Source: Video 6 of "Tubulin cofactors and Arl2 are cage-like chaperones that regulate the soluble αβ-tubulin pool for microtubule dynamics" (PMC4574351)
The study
The authors study how tubulin cofactor proteins and the small GTPase Arl2 handle soluble tubulin, using purified proteins, electron microscopy, crystallography and live budding yeast (Saccharomyces cerevisiae).

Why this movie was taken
It is one of a set comparing wild type cells with cells expressing cin4-Q73L, a version of yeast Arl2 (Cin4) designed to stay GTP-bound. Here wild type cells (strain yJM0562) carry a galactose-inducible cin4-Q73L plasmid (pJM0231). Tub1-GFP labels tubulin and microtubules, shown in greyscale in a single panel. Spinning disk confocal; each frame combines 15 planes 400 nm apart, every 5 s for 10 min. The clock printed in the frames runs from 0 to 600 s. No scale bar is visible.

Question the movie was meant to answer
What do microtubules look like, and how do they behave over time, in cells expressing cin4-Q73L?

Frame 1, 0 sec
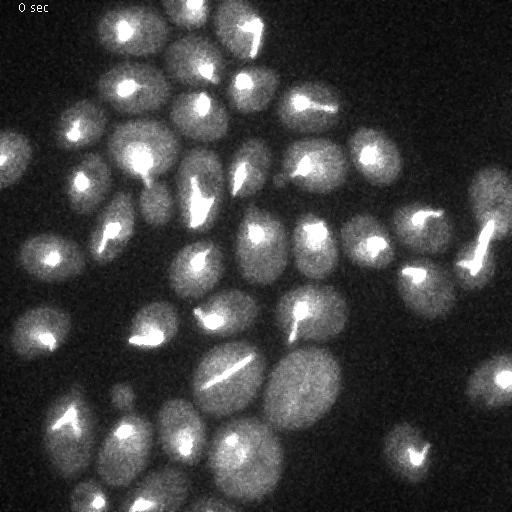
These budding yeast cells build microtubules from αβ-tubulin, here reported by Tub1-GFP. Yeast microtubules normally grow from spindle pole bodies set in the nuclear envelope: nuclear ones form the spindle, while cytoplasmic ones grow, shrink and probe the cortex, moving the nucleus toward the bud neck. The tubulin cofactors and Arl2/Cin4 handle the soluble dimers that feed this polymer. Because Arl2 is thought to work through a GTP cycle, cin4-Q73L, designed to stay GTP-bound, tests what happens when that cycle is biased, with induction already under way before filming.

At time zero most cells still hold polymer, concentrated in one compact focus per cell, probably a pole body or short spindle. Many foci carry only one or two short cytoplasmic microtubules or bundles; in one budded cell such an extension reaches the bud neck. The cells are not uniform. One budded pair holds a thick bar that crosses the neck into both cells, with a thinner arm leaving its far end at an angle: probably an anaphase spindle with a cytoplasmic microtubule at one pole. One large cell contains a long straight bar, probably an elongated spindle lying within a single cell body, and its large neighbour shows only diffuse tubulin and no clear polymer. The cytoplasmic haze in every cell is probably mostly unpolymerised tubulin. The foci are saturated, so their brightness cannot measure polymer amount, and one frame without a control cannot show whether dynamics are altered.

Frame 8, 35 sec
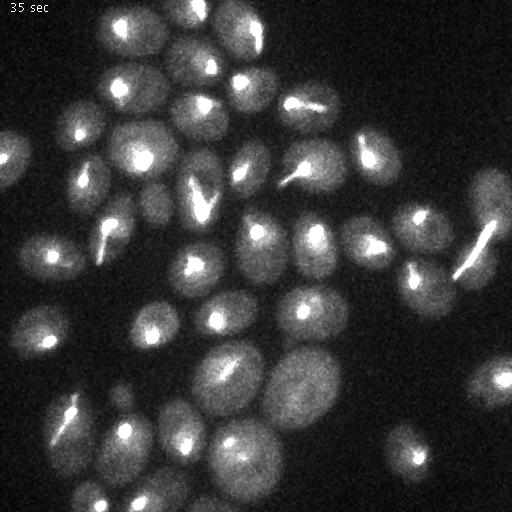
The microtubules are turning over by dynamic instability: individual ones grow or collapse within tens of seconds, out of step between cells, so bias in the Arl2 cycle has not frozen the array. In several cells a cytoplasmic microtubule is lost down to its pole focus. One long, flat extension holds until about 25 s and is gone by 30 s, as expected of a catastrophe with rapid plus-end depolymerisation; the one reaching a bud neck disappears at about the same time. Meanwhile other cells extend microtubules, one toward a tiny neighbouring bud, so they still have tubulin that can polymerise.

The straight bar in the large cell shortens to less than half from both ends and dims. My earlier reading of an elongated spindle is now less secure: anaphase spindle breakdown would normally leave bright poles at the far ends, and none remain. It may be a microtubule bundle; tilting alone would not readily explain the dimming. Its large neighbour still shows no clear polymer. Without a control, whether catastrophes are unusually frequent stays open.

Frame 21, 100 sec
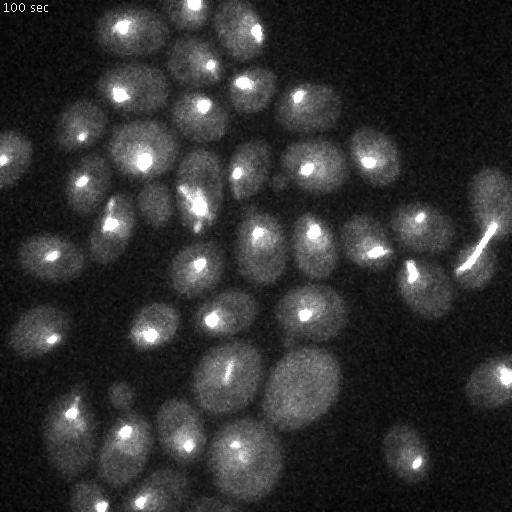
Cytoplasmic microtubules are being lost faster than they are replaced, so by 100 s far fewer cells carry a long extension than at 35 s. Catastrophes remain out of step: one long microtubule shrinks almost to its focus by 55 s, and the one directed toward the tiny bud is gone by 70 s. The foci persist and can still support growth. In the cell with two V-shaped arms, both collapse by 70 s, then short new projections leave in other directions; a nearby cell loses its long microtubule and regrows one on the opposite side.

The thick spindle crossing the bud neck holds, as expected of a bundle with stabilising crosslinks; what lengthens, swings and shortens is the cytoplasmic arm at one pole, which lies in line with the spindle at 35 s and bends away from it again by 100 s. Such pivoting about the pole is known from other budding yeast cells (PMC3983083). In the large cell, the short bar fades, then reappears at a new angle by 100 s, so it was not simply disassembling; regrowth or rotation could explain this. In the wild-type movie of this set, long microtubules are about as common at 100 s as at the start, so the net loss here is unlikely to be bleaching alone. Fewer polymerisable dimers could favour it, but Tub1-GFP haze cannot show whether tubulin is assembly-competent.

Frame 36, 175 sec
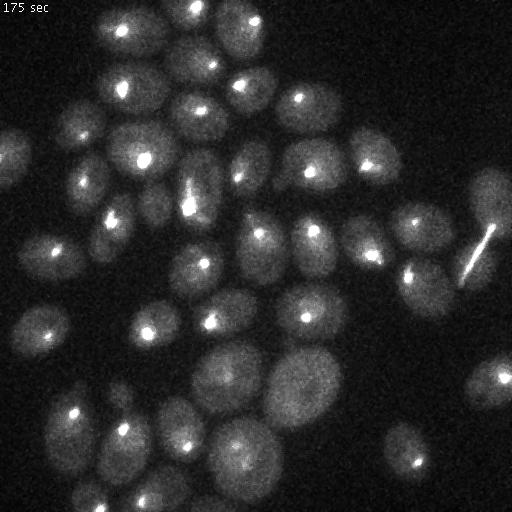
Net loss of cytoplasmic microtubules continues, but pole foci still start new growth, so nucleation and some polymerisable tubulin survive. In the multi-armed cell, one arm goes by 125 s and a lower one collapses around 150 s, while a new microtubule or bundle grows the opposite way through 175 s. Other growth is brief: a lower-left cell grows an extension sideways by 150 s and loses it within 10 s, a typical slow-growth, fast-catastrophe pattern. The cell that had regrown a long projection, pointing away from its smaller lobe, keeps it to 140 s, then loses most of it by 150 s.

The large cell's bar fades by 140 s to a faint patch, so its earlier return did not last. The spindle crossing the bud neck keeps its place and length, while the arm at one pole thins to a faint tail that still swings between in-line and bent positions. The cytoplasmic microtubules at that pole are therefore being lost before the spindle itself, which fits crosslinked spindle microtubules being the more stable class. Many foci look smaller, probably from lost short microtubules, but bleaching also dims them.

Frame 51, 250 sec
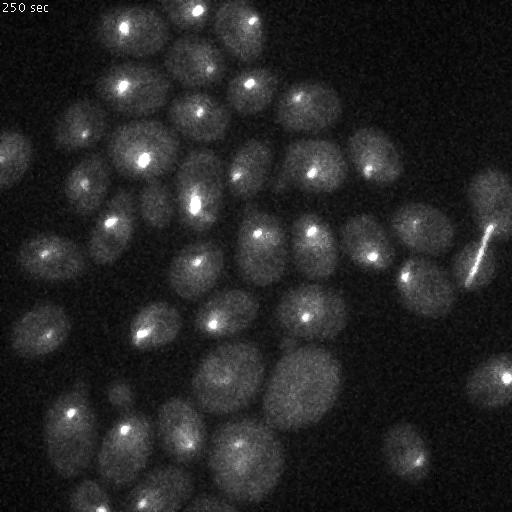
Pole foci still launch microtubules, but most are short and brief, so the array stays sparse by 250 s while nucleation persists. In the multi-armed cell, the long arm shortens by about 210 s, then a new pair stands at right angles by 225 s; both are mostly lost between 240 and 250 s. A cell above it sends out a thin microtubule at 225 to 240 s that is almost gone by 250 s, while another extends a projection to 200 s and loses it by 210 s. At the top edge a pole holds a short extension from about 185 to 220 s, then loses it by 235 s. This growth followed by complete loss would fit limited polymerisable tubulin, but low rescue alone could produce it; in wild-type yeast, rescues of cytoplasmic microtubules have been measured about as often as catastrophes (PMC2958848).

Several foci have faded almost into the haze while others stay bright. Bleaching alone should be more even, so polymer loss probably contributes.

The spindle swings by several degrees about its end beyond the bud neck without lengthening, and a faint cytoplasmic arm remains at its opposite pole, so pushing or pulling through that arm could turn it. The large cell without polymer remains so.

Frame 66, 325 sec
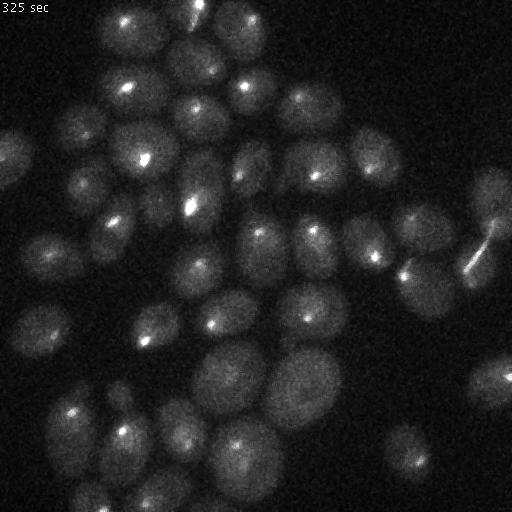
Poles still start microtubules, but survival varies widely between cells. At the top edge, the pole that lost its extension earlier grows another by 290 s that is still there at 325 s, so a microtubule or bundle can last tens of seconds under cin4-Q73L. In the multi-armed cell, by contrast, a side arm grows by 275 s and is lost by 310 s, leaving a compact focus. Beside it, another cell loses its projections by about 290 s. Short growth followed by complete loss still fits low rescue or limited assembly-competent tubulin.

The spindle loses polymer in a step. Between about 250 and 260 s the half beyond the bud neck drops by roughly 40% in Tub1-GFP signal, while the half in the other cell body stays thick and pole foci elsewhere hold their brightness, so bleaching cannot explain it. A set of microtubules from one pole, or a cytoplasmic bundle lying along the spindle, has probably depolymerised as far as the neck. The spindle stays joined but bends gently in the thinned half, and a faint cytoplasmic arm at the opposite pole bends to a new side by about 310 s. The large cell's residual patch fades further into haze; bleaching may contribute.

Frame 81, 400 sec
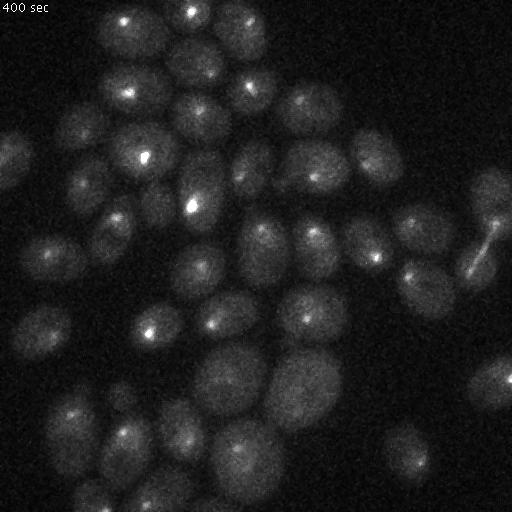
The array becomes sparser still: by 400 s almost every remaining polymer is a pole focus, and no cell gains a lasting long microtubule. The top-edge extension shortens by 340 s and is essentially gone by 350 s, so its persistence was only temporary. The multi-armed cell makes just a brief stub around 360 s, and a cell above it starts a short one at 390 to 400 s, so poles still nucleate but elongation fails early. Several foci dim, by about a fifth on average, while the diffuse tubulin falls by less than a tenth. Bleaching should dim both, so this suggests polymer loss, though focal drift could contribute.

The spindle across the bud neck loses its second thick half in another step: between about 350 and 365 s the half in the lower cell body drops by about a third, far more than other foci over the same seconds. What remains is thin and even, with a spot at each end, one on either side of the neck, as expected of an anaphase spindle with its poles in both cells. Two separate steps, one per half, suggest that microtubules from each pole were lost at different times while a crosslinked core survived. It is not visibly elongating.

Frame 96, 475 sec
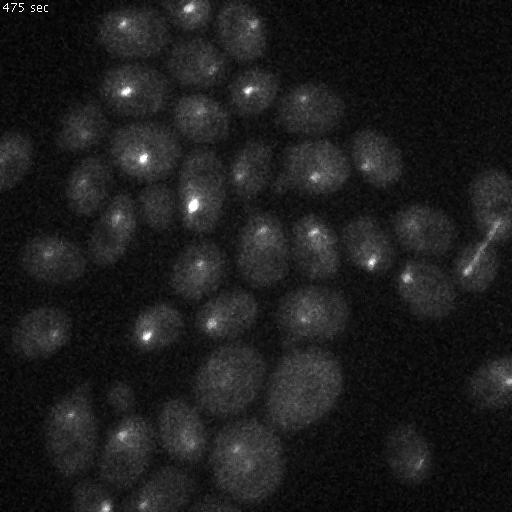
The array has settled into a sparse state. Poles and short spindles persist, but no cell regains a lasting long cytoplasmic microtubule. The brightest focus, in an elongated cell, makes a short stub around 425 s that is gone by about 450 s, so nucleation continues while elongation still fails early. A neighbouring bright focus becomes rounder as its short projection is lost, and one central cell's focus sinks nearly into the haze. Another compact focus becomes elongated sideways, probably a short spindle turning or a stub changing direction.

The bar across the bud neck stays thin and almost constant in length, with one end marked by a spot. That still fits an anaphase spindle, held together by crosslinked overlapping microtubules and perhaps stalled, since sliding would normally lengthen it over this time. Its survival suggests that nuclear bundles resist conditions that short-lived cytoplasmic microtubules do not. Limited assembly-competent tubulin could explain this, but so could low rescue, and bleaching increasingly hides faint single microtubules.

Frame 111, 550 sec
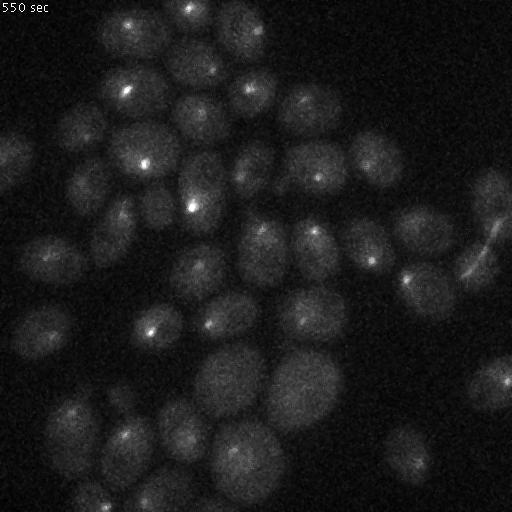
The array stays in its sparse state: poles keep nucleating, but elongation still fails within tens of seconds. In the small round cell left of centre, a stub leaves the bright focus at about 490 to 510 s and has mostly shrunk back by 525 s. The brightest focus puts out a short side projection around 525 s that remains only as a weak trace at 550 s. No cell rebuilds a long cytoplasmic microtubule, and several foci dim further, which bleaching cannot be separated from.

The spindle across the bud neck changes shape. It is nearly straight at 475 s and is gently bowed from about 525 to 550 s, by about 5% of its length, with a weaker spot at its lower pole and little change in the distance between its poles. My suggestion that this spindle was stalled now looks less secure: slow sliding of a thin anaphase spindle pushing against the cell ends could buckle it. Cortical pulling or a change in tilt could also contribute. It has not broken down.

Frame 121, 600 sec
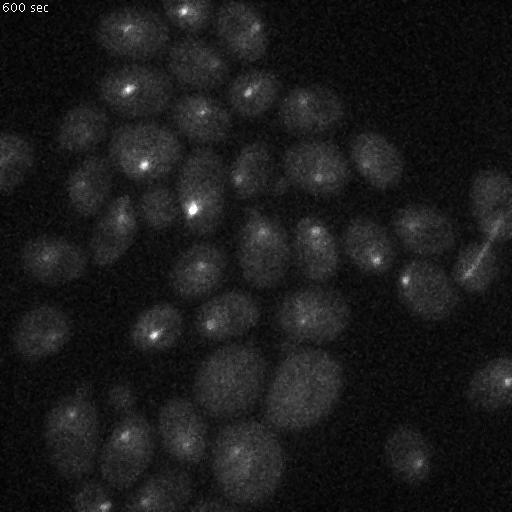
The array ends the movie sparse but not static: the poles persist and some still carry short polymer, while no cell regains a long cytoplasmic microtubule. In the small round cell left of centre, the focus becomes a short oblique bar by 600 s, either a new stub or a short spindle turning into view. One upper cell's focus also looks elongated. The two large cells without clear polymer still show only diffuse tubulin.

The spindle across the bud neck loses part of its bow by 600 s. Its poles have moved apart by only about 7% since 370 s, when both first became distinct. Very slow sliding would explain this, and a change in tilt could; full elongation is not happening, so a nearly stalled anaphase spindle fits best.

Over ten minutes, nucleation and crosslinked bundles outlast cytoplasmic microtubules. Wild-type cells in the companion movie bleach more yet keep many long microtubules for minutes, so bleaching alone does not explain the sparse array here. Biased Arl2 cycling probably limits assembly-competent tubulin, but low rescue remains an alternative, and the wild-type cells are not matched for plasmid or induction.

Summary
Yeast spindle pole bodies nucleate microtubules from soluble αβ-tubulin. Nuclear microtubules form the spindle, while cytoplasmic ones grow, shrink and probe the cortex. Arl2/Cin4 and the cofactors are thought to manage the dimers that feed both; in purified complexes, a non-hydrolysable GTP analogue blocks tubulin release from them (PMC12881605).

At 0 s most cells hold a bright focus, probably poles or a short spindle, and many carry a cytoplasmic microtubule or bundle. Catastrophes, out of step between cells, remove most long extensions by 100 s. Poles keep nucleating, but new growth is usually lost within tens of seconds; one pole at the top edge holds an extension twice, at about 185 to 220 s and 290 to 340 s. From about 400 s the array is sparse, with stubs but no lasting long microtubule.

One large cell's bar shrinks by 35 s, changes angle by 100 s and fades by 140 s. A probable anaphase spindle crosses a bud neck throughout. Its cytoplasmic arm swings and fades, then its two halves thin in separate steps, at 250 to 260 s and 350 to 365 s, leaving a thin core that survives. Diffuse Tub1-GFP persists but falls by about 60%, so single faint microtubules could be missed late.

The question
Largely answered for appearance and behaviour. In these cells, microtubules are mostly compact pole foci with few, short cytoplasmic extensions. They remain dynamic: they nucleate, grow briefly and collapse. The 0 and 100 s frames show the clearest loss, when diffuse signal has fallen by only about a fifth; 325 s shows a surviving extension; 475 and 600 s show the sparse array and persistent spindle.

Compared with the other movies, the array is sparse. Structures longer than roughly 40% of a cell fall from 8 to 2 in the first 100 s here, but number 12 to 15 in the wild-type field over that time and stay near 10 to 350 s, although that field bleaches more. The 90 min movie keeps 9 to 12 between 100 and 350 s, and the chromosomal cin4-Q73L strain has only 1 to 4 throughout. This supports an effect of cin4-Q73L, but each is a single field, and the wild-type cells carry no plasmid. The sparser array fits longer induction than the 90 min movie without proving 180 min. Catastrophe and rescue rates, and whether diffuse tubulin can assemble, remain unmeasured.

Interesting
1. Most long microtubules disappear in the first 100 s, although induction began long before. Slow accumulation of Cin4-Q73L should not act so abruptly. Wild-type cells do not show this loss despite more bleaching, so imaging light alone is an unlikely cause; it may add to an already weakened array, or long microtubules in this small field may have collapsed by chance. The early loss is fairly certain; its cause is a guess. Test: vary exposure and the delay before filming, alongside uninduced and wild-type Cin4 controls.

2. The large cell's bar vanishes without leaving bright poles, and its neighbour shows no clear polymer throughout. The bar may be a bundle detached from poles, and these cells may have lost nucleation or usable tubulin. The absence of visible polymer is moderately certain, its meaning weakly so. Test: add a pole marker such as Spc42-mCherry and a viability dye.

3. The bud-neck spindle loses polymer in two steps, one half at a time, yet stays joined, and its poles separate by only about 7% between 370 and 580 s. Microtubules from each pole may be lost separately while crosslinks preserve a core and scarce dimers limit elongation. The steps are fairly certain, since other foci do not drop with them; the slight lengthening is less so, since tilt affects length. Test: track both poles in three dimensions, with Ase1 labelled, against control anaphases.

